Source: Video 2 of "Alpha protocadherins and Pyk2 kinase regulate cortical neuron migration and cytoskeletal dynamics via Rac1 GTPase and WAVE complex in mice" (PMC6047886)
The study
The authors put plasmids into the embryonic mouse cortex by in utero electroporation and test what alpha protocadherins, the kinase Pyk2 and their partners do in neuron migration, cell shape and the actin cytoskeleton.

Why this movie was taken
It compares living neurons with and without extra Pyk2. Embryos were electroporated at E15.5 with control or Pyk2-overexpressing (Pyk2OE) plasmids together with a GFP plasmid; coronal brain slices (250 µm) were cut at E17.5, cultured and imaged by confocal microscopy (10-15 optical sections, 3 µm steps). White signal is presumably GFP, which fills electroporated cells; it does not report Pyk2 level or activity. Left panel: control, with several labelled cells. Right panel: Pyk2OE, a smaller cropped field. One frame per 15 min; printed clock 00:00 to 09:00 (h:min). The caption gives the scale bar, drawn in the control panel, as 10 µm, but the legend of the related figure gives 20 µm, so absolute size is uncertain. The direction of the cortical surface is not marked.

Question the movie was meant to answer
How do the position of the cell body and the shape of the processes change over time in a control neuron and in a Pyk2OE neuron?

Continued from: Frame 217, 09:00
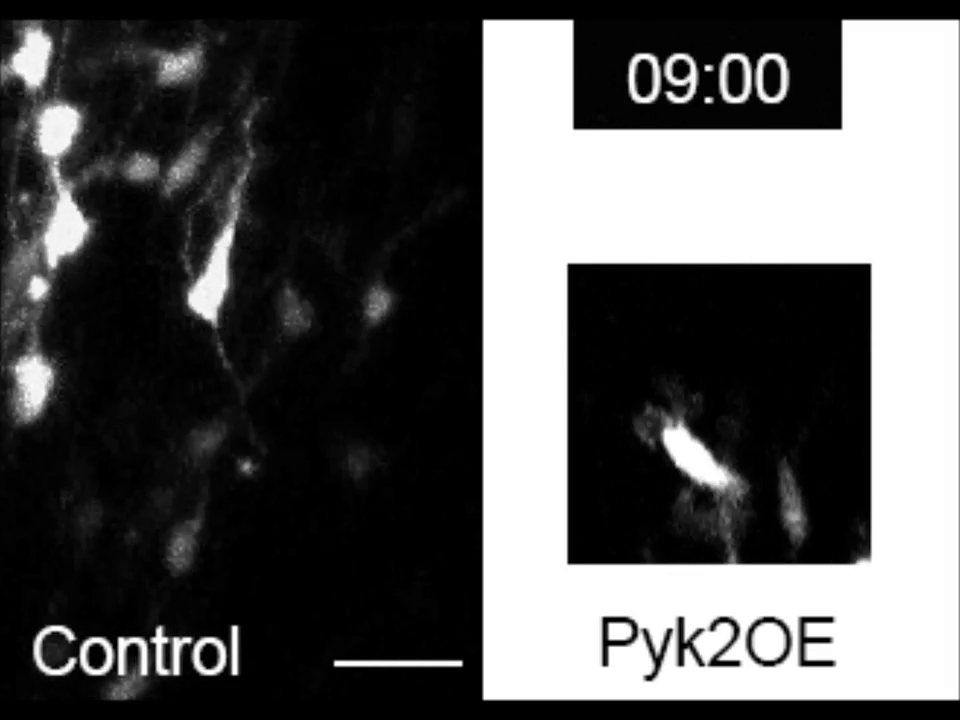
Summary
Migrating cortical neurons test branches, stabilise one as a leading process, then draw the soma into it. In other work, actin and adhesion turnover drive the tip while microtubules and actomyosin move the nucleus; GFP here shows only shape. The control neuron follows this order. It branches from 00:00 to 01:30, consolidates a bundle at 02:00, and becomes a cone behind a long straight process by 04:00, having moved little. Most of its advance comes later: its front pushes first around 05:00, it samples sideways branches at 05:45-06:00, selects one forward branch by 08:00, and is a slender cone at 09:00. The Pyk2OE neuron also grows processes, but none lasts. Its dominant process collapses by 02:00, its long axis at 04:00 has almost lost its rear half by 05:00, and an oblique process collapses by 06:15. At 09:00 it has a smooth, oblique soma with diffuse tufts. Its soma shifts sideways by nearly two widths between 00:00 and 04:00, but faint fibres around it shift the same way by about one width, so more than half is tissue or field drift. The cell's own sideways move is under one width, clearest at 02:30-02:45, and by the end it has little net displacement relative to those fibres.

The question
The movie answers it partly. The control soma advances about 1.2 scale-bar lengths in the presumed pial direction, four-fifths of it after 04:00, while its branches resolve into one main leading process and a trailing thread (04:00, 06:45, 09:00). A 20 µm bar makes the somata about as wide as control cells in the study's other slice movie, so it is the likelier value; the advance is then about 24 µm, or 2.7 µm/h, within the 2-4 µm/h reported for multipolar neurons (PMC4231986). The Pyk2OE soma makes essentially no forward advance, while its processes repeatedly grow, switch poles and collapse (02:00, 04:00, 06:45, 09:00). The difference between these two cells is clear. Its cause is not: there is one featured neuron per condition, the pia is unmarked, Pyk2 is not visualised, and processes can leave the imaged sections. Normal multipolar neurons also extend and retract processes and move erratically (PMC4231986), so the two cells may simply be at different stages. Cell health could also contribute.

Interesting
1. The control neuron's rear bulb stays in place for nine hours while the soma moves away and the thread to it lengthens. It could be an adhesion site on a nascent axon. The stationary position is clear; anchorage is likely, axon identity uncertain. Axonal and adhesion markers, or laser-cutting the thread to look for recoil, would test this.

2. The control soma passes a fork by filling one arm while the other is left near its rear (06:45-09:00). Nuclear machinery may follow the branch with better traction. I am moderately sure of the sequence, not the cause. Imaging the centrosome and nucleus, then ablating one arm, would test it.

3. The Pyk2OE neuron can build long processes, notably the 04:00 axis beside a persistent faint fibre, but does not keep them or move its soma into them. Excess Pyk2 may impair stabilisation or coupling rather than outgrowth. This is tentative, as part of the axis may belong to another cell, and a neighbour in the same slice, probably carrying the same plasmid, moves into view at 08:15-08:30. Many sparsely labelled cells with Pyk2 level measured in each, a kinase-dead Pyk2 and actin or adhesion reporters would test it.

